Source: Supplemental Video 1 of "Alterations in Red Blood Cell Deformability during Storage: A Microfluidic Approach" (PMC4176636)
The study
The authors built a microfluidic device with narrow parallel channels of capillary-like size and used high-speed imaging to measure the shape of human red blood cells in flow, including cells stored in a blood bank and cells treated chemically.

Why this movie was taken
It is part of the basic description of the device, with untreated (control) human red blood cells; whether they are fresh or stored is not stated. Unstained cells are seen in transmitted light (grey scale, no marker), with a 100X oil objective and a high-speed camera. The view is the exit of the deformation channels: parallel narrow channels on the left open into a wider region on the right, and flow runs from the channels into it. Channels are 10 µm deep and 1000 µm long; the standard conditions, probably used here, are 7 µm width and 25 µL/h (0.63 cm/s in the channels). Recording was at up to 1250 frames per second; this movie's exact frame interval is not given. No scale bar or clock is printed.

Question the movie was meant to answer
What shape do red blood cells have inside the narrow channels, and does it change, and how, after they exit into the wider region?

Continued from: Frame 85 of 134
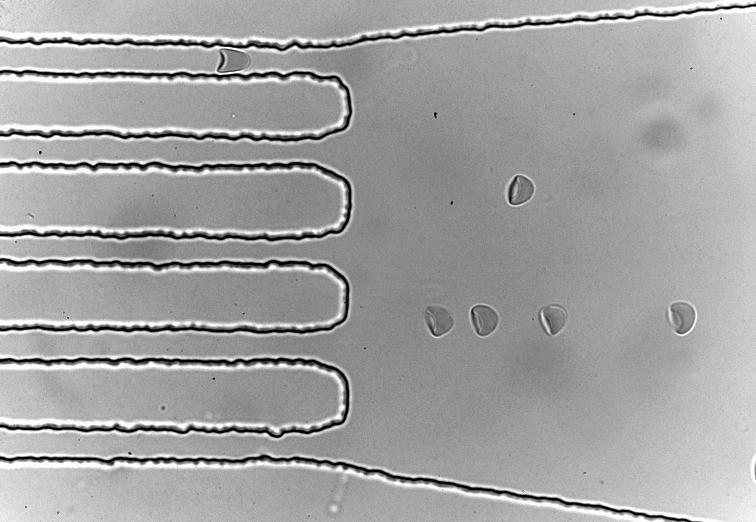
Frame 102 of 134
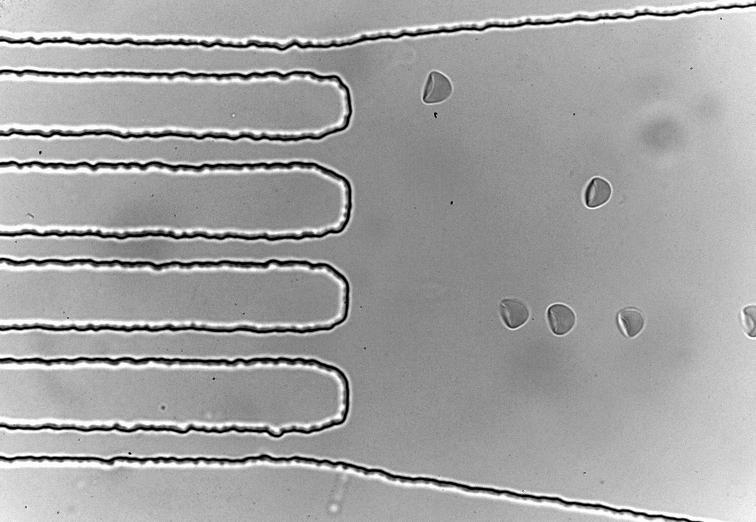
The outermost upper channel releases its parachute, and this cell opens like the others. It keeps nearly full channel speed to the mouth, then its step falls to about half by frame 93 and about 30% by the end. The skirt widens by about 30%, to roughly 7.5 µm, while the length drops 15–20%. The rear is still hollow just outside the mouth but nearly straight within about three more frames. At 1250 frames per second that is 2–3 ms, so braking flow and tilt are likelier causes than spectrin recoil. The cell also veers toward the midline, probably because flow spreads around the rounded pillar end more than along the gently flaring wall.

The older file keeps its spacing at just over a fifth of channel speed. Its oldest member reaches the view's edge still folded, nearly 70 ms after exit at that frame rate. By then its outline is almost as long as wide, having rounded steadily since it left the mouth, so recovery may be under way. The remaining fold shows that transit through the view is too short for this cell to regain a disc.

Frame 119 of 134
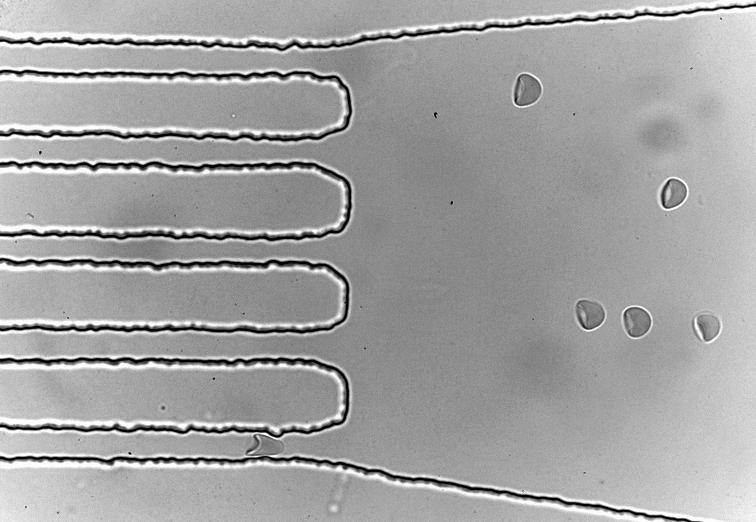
The lowest outermost channel delivers a new red cell, already bent into a deep-hollowed parachute, so this channel too folds cells upstream. One trailing rim, toward the outer wall, extends farther back than the other, and this unevenness lasts for several cell lengths. The fold is therefore probably slipper-like: a membrane lying off the flow axis meets unequal shear on its two sides. In this view, though, the cell runs close to the channel's centre, so any offset is small or lies in the depth. It advances about 5% slower than the lower inner parachutes, the same deficit as the cell in the opposite outermost channel, which favours slightly weaker flow at the edges of the device. It has not yet opened.

The cell last released from the upper outermost channel finishes braking, from nearly 30% to about a quarter of channel speed, with little further widening. A curved rim becomes visible behind its nearly straight rear, probably through a small rotation, so its hollow persists. The older cells keep equal speeds and spacing. The two younger cells of the lower inner file grow slightly rounder, while the one from the upper inner channel still shows a folded rear over 60 frames after exit, about 50 ms at 1250 frames per second. Both fit slow recovery.

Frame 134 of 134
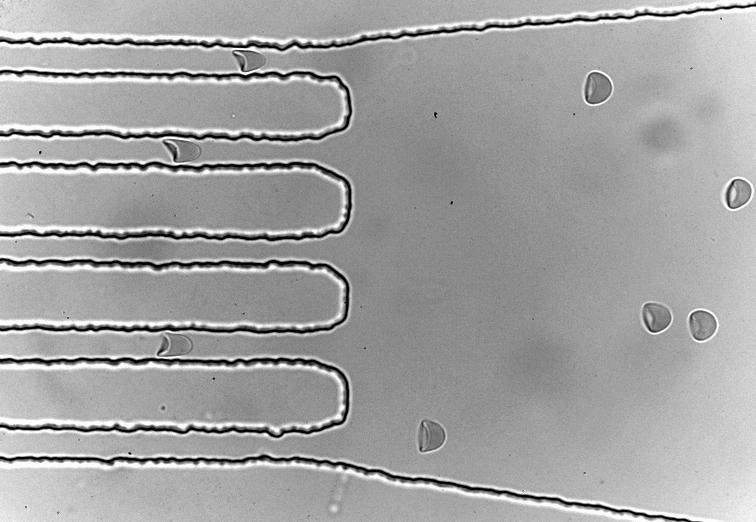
The lowest outermost cell exits and opens, so a lopsided, slipper-like fold again does not prevent the response. Its step falls to about half by frame 126, then to roughly 30% of its channel speed. The cell widens by about 40% and shortens by slightly more than a quarter, partly because the spreading flow squares up its longer rim. Its hollow rear becomes almost straight within a few frames, too quickly for spectrin recoil to be the main cause.

Three more parachutes arrive at steady speed, each with one trailing rim longer than the other. The upper inner one has a dark, uneven fold and moves about 8% slower than the others, like its predecessor there. That repeat points to the channel's flow or entry position rather than one unusual cell.

Drifting cells stay cupped or D-shaped, but those left in the lower inner file have rounded since exit, to a short-to-long ratio near 0.88. Partial recovery or a slow turn of the cup would explain this. The upper inner channel's earlier cell nears the view's edge still folded, some 80 frames after exit, about 64 ms at 1250 frames per second. Flow thus imposes the parachute and quickly opens it at the exit, but complete disc recovery is not seen within this view.

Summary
Narrow-channel flow folds these red cells, and the exit reopens them. In the channels, fluid moving faster on the axis than near the walls bends each flexible membrane into a parachute, with a rounded nose leading and a hollow rear. This form held at 4–5 µm per frame up to the mouth, so shear and membrane elasticity were probably in balance.

As the walls recede, the cell brakes and widens, typically by 30–50%, while shortening by about 15–30%. Most of this took about 3–10 frames, or 2–8 ms if recording was near 1250 frames per second. Exits followed closely spanned frames 11–19, 43–52, 47–57, 57–68, 68–85, 85–102 and 119–134. Loss of confinement and lengthwise squeezing by decelerating fluid probably drive the opening.

The released cells then drifted at about a fifth to a quarter of channel speed, cupped or D-shaped, for up to roughly 70 ms. Several slowly rounded: in the lower inner file the short-to-long ratio rose from about 0.75 to 0.9 over 60 frames or so. Slow spectrin recoil against membrane viscosity probably contributes, although gradual turning of the cups could too. Files formed because leading cells braked first.

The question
Inside the channels, red cells are parachutes, sometimes lopsided and slipper-like (frames 39, 119, 134). After exit they do change: they become broader, shorter cups or D-shapes within a few milliseconds, as successive frames 11–19 and 43–47 show in single cells. The movie answers these parts clearly.

It answers the later course only partly. Outlines of several cells became rounder and one hollow rear straightened (frames 19–31), so partial recovery is likely. No clear biconcave disc appeared before cells left view, and some kept a fold for 50–80 frames (frames 68, 102, 134). Tilt can mimic filling or hide the hollow, depth is unseen and the frame interval is assumed, so neither a true recovery rate nor complete recovery can be measured here. This fits other work, in which strongly deformed red cells took up to about two seconds to regain normal shape (PMC8303182).

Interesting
1. Two successive cells in the upper inner channel had dark, uneven folds and moved 8–10% slower than cells of the lower inner channel (frames 39, 134). Cells in both outermost channels were about 5% slower too, so flow probably differs between channels; off-axis entry is another possibility. I am fairly sure of the repeat but unsure of the cause, with only two cells. Tracer beads, many more cells and imaging near the inlet would test this.

2. Three cells beyond the upper channels drifted in contact, one bent like a crescent around its neighbour (frames 1–39). This could be weak adhesion or hydrodynamic crowding. The contact is clear; adhesion is a guess. Protein-free buffer versus added fibrinogen or dextran, with a separating shear step, would distinguish them.

3. One cell in the upper file carried small bright spots that travelled with it (frames 1, 19). They could be a vacuole, membrane dimples, an attached particle or lensing. My confidence in any one is low. Focal stacks with membrane dye and a blood-film stain would help identify them.

